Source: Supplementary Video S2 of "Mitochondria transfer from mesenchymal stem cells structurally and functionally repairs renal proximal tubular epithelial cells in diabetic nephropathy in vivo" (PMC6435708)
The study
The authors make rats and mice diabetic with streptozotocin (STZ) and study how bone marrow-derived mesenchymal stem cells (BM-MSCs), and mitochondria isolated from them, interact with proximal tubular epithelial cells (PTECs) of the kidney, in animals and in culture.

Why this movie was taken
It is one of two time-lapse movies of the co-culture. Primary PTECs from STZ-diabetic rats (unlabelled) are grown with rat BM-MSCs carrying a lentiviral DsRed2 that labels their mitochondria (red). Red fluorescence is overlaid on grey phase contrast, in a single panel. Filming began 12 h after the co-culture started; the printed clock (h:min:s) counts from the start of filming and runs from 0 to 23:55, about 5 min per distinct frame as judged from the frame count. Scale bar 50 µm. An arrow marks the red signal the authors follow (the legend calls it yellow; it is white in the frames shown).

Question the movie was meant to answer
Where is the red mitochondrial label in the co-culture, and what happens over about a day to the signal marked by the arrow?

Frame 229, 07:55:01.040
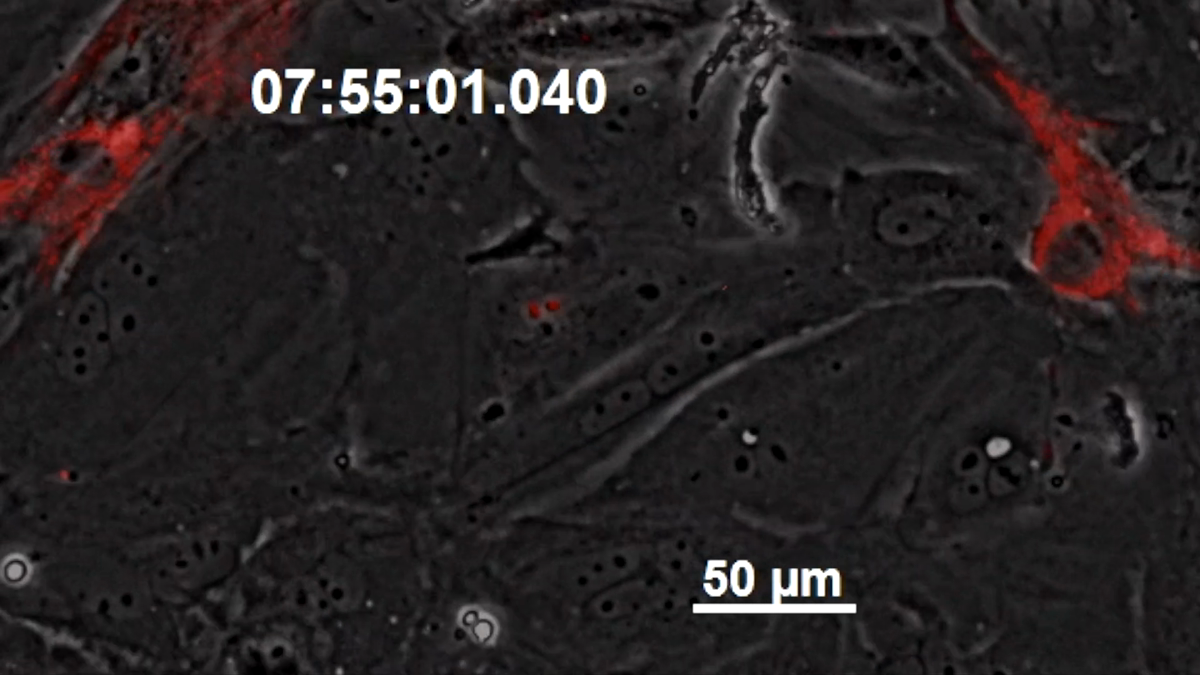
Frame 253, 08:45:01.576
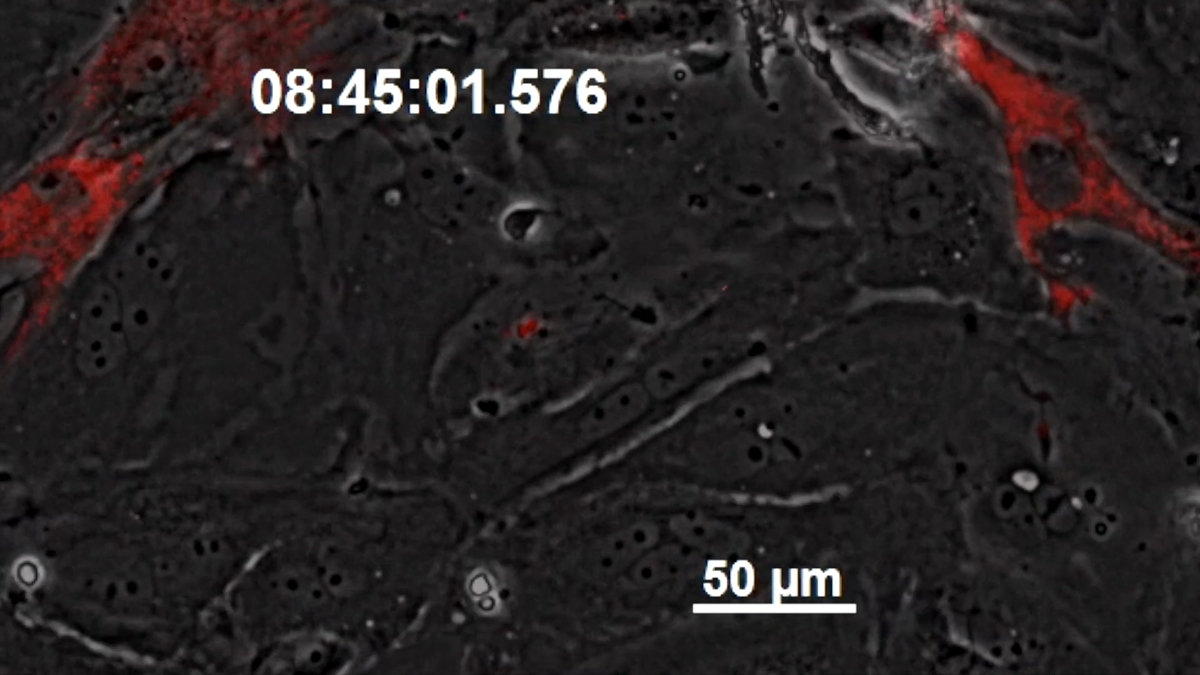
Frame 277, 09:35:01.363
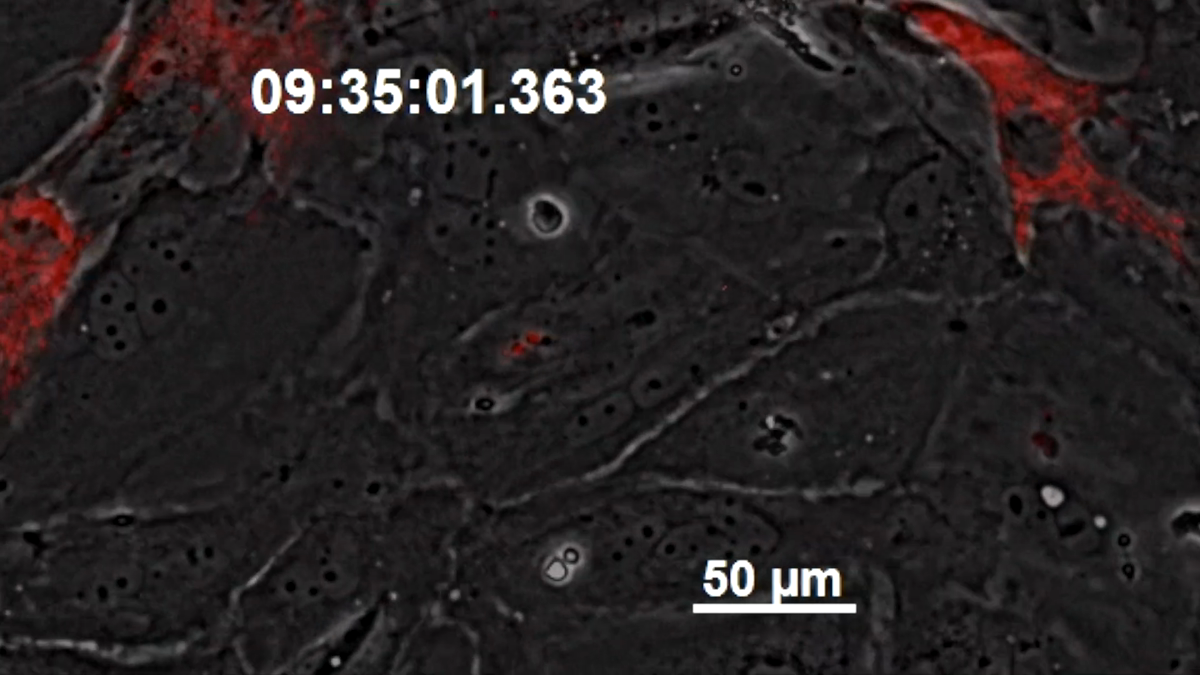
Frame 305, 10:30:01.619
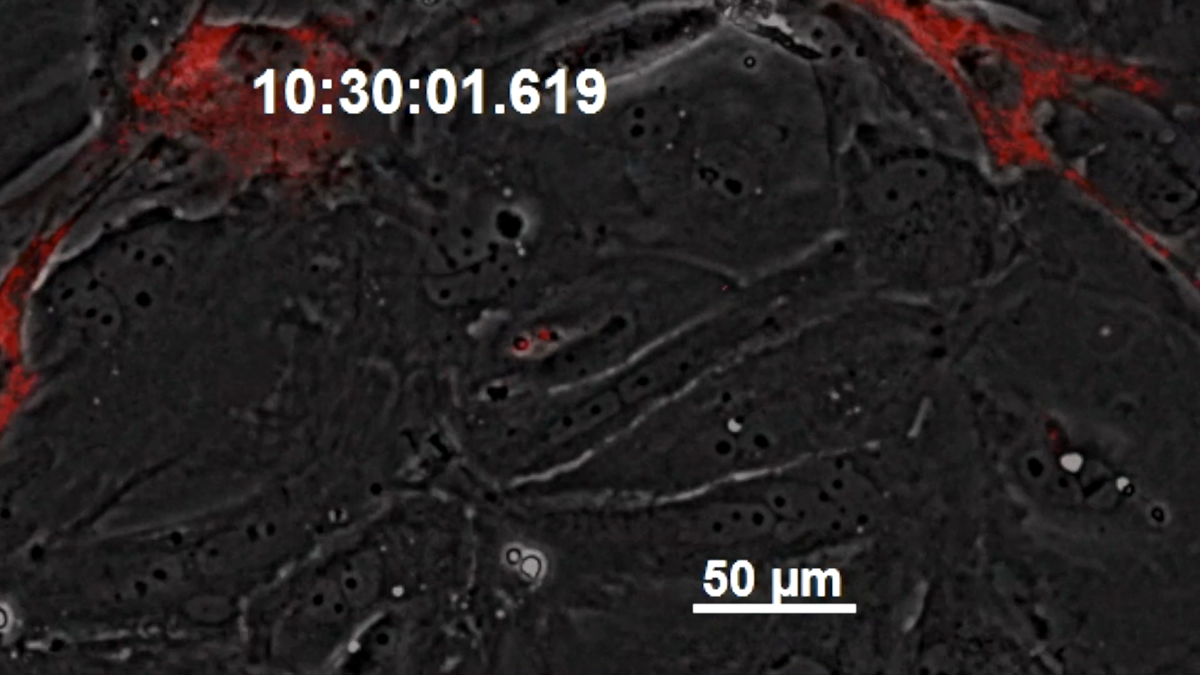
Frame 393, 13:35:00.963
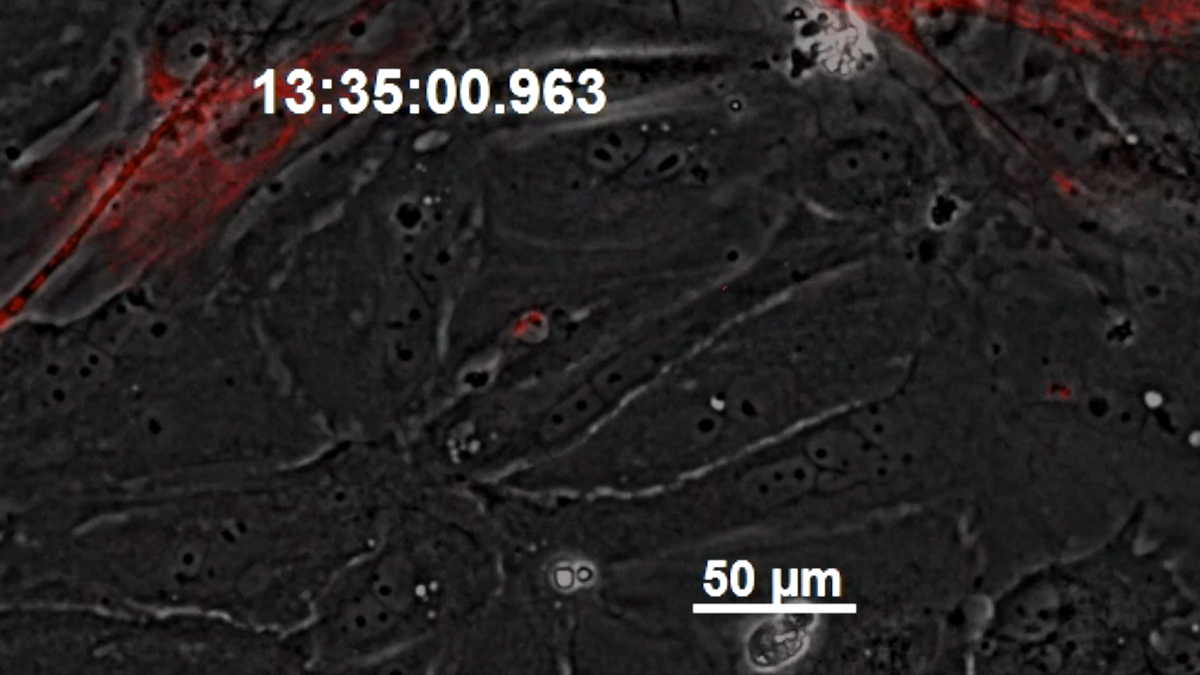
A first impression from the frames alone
A stem cell process sheds a labelled piece during migration; it becomes a compact dot and only hours later moves with a tubule cell. Seen: as the stem cell retreats, a DsRed2-positive piece stays on the stretched process (about 7:00-8:45), rounds up and compacts by about 13:00. It lies right beside the binucleate cell's bright granule at about 10:55, yet by 11:40 the granule has moved well away and the dot has not. It stays almost fixed for many hours, and only from about 20:30 keeps close to that cell's nuclei as they shift. Established: migrating cells can leave mitochondria-containing material on retraction fibres, and neighbours can engulf it (PMC10718147). Inference: label passes by breakage, waiting on the substrate, then late uptake, and first contact alone was not enough. This differs from transfer through an open nanotube, but entry is not resolved.

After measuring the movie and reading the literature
Stem cell tails snap, leaving labelled pieces behind
In one filmed field, four of six stem cell processes that we followed snapped and left pieces carrying a mitochondrial label on or in kidney tubule cells, and both pieces that the authors' arrows follow came from such a break; whether and when the pieces get inside is not shown.

The test that would settle entry, a z-stack with membrane dyes, cannot be run on these films, and the two tests of late uptake that could be run came out against it. The dot is nearly still only from 13 to 15 h, then moves 12 and 15 um. Its movement is no better tied to the nucleus late than at 11-13 h, and shifted nulls do as well. After 20:30 dot and granule move differently. The first reader's 'waits, then late uptake' is therefore not supported.

The shedding itself is real. A migrating stem cell draws out a red process; at about 7:00 the red falls to background between cell and distal piece, and by 8:10-8:45 the dark strand ends free. It beads, rounds near 9:30, and breaks into dark grains and red dots. The main dot keeps its brightness for about ten hours. Nuclei pass within 4.5 um at 10:55 and move on. This need not be a failed uptake; engulfment then, or the piece lying on or under the sheet, fit as well.

Four of six processes followed, all in one field, broke and left red pieces. Two did not: one cell left the field leaving no red, and one nearly pinched tip was pulled back. Video S1 is the same field just before S2, since S2's first frame matches S1's last at the scale-bar ratio. So there is one culture, not two, and S2 must start near 21 h 45 min, not 12 h as its legend says.

Tracked backward through S1 without a lost frame, both arrowed signals were beads on one broken process at frame 44. Fig 2a shows one of them only after the break. But 14 isolated red objects were present in S1's first frame, before these breaks, rising to 29; their origin is unknown, and S2 shows no such rise. So breakage explains the followed pieces, not all label.

The authors report stretched processes and contact and say that they lack direct evidence of the route. Fig 3c shows red spots within drawn tubule cell outlines at 96 h, without route or timing. Release of mitochondria-bearing material as retraction fibres break, and its absorption by other cells, is known for migrasomes. What is left as new is this cell pair and the origin of the two arrowed signals. Tension as the cause, entry, and any function of the label are untested. As established background, DsRed proteins resist lysosomal breakdown, so a lasting compact dot does not show working mitochondria.

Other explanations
1. Late uptake after a long wait (first reader): for, a curved margin surrounds the dot and nuclei at frame 591; against, no coupling onset beats shifted nulls, the dot moves at 15-20 h, and it is not locked to the granule later. 0.2.
2. Early uptake, nuclei and granule then moving inside a broad flat cell: for, rounding, halo and break-up at 9:30-11:00; against, no z information, margins unclear, separation reaches 31 um at 16.7 h, and coupling at 11-13 h is no better than the null of 0.56. 0.45.
3. Piece stays on or under the sheet: for, widefield phase cannot exclude it and movement is not locked to the cell; against, little. 0.35.
4. Open nanotube as the route: for, a thin link exists before the break; against, the piece is part of the process and the strand has a free end by 8:10-8:45. 0.05.
5. Object switching, drift or repeated frames: against, checks (shift estimator recovered a known shift). <0.05.
6. Floating red debris: such blobs do appear (frames 317, 505), but this piece is on the process beforehand. <0.05; for the unexplained isolated spots in S1 and S2 it is not excluded.
7. Migrasome or active mitocytosis versus mechanical tearing: not separable without markers such as TSPAN4; cause untested.

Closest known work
Nearest opened: PMC10718147 (review, passages read): migrasomes on retraction fibres detach as fibres break, may carry damaged mitochondria, and are absorbed by recipient cells. Same principle; left as new: MSC-to-tubule co-culture, whole processes beading rather than marked migrasomes, and that the paper's two arrowed signals arose this way.
PMC11127344 (review of MSC mitochondrial transfer, passages read): lists nanotubes, EVs, gap junctions, fusion, extrusion and migrasome mitocytosis; torn processes not named in passages seen.
PMC4942965 (passages read): lung MSC mitochondria move in nanotubes into epithelial cells, also seen in vesicles; different route.
PMC6435708 (source, passages read): same films; route stated as unknown.
Abstract only: PMC12226421 (endothelial migrasomes with mitochondria, taken up), PMC11749555 (human MSC migrasomes, senescence signals), PMC5260876 (MSC to corneal epithelium, nanotubes).

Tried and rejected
Earlier claim that breakage is the main source of transferred label: dropped, because 14 isolated red objects precede it in S1 and origins were not counted. Late coupling of dot and nucleus: not above shifted nulls. Dot-granule locking after 20:30: not seen. S1 as an independent repeat: rejected. S3/S4 as breakage controls: no MSCs. Arrowed dot as a co-tracked control in S2: automatic track failed, unused. Isolated-spot count in S2: 5-13 with no trend, so it does not show accumulation of pieces. Red rise as new label: not interpretable. First shift estimator crashed and was replaced. Searches: checks.

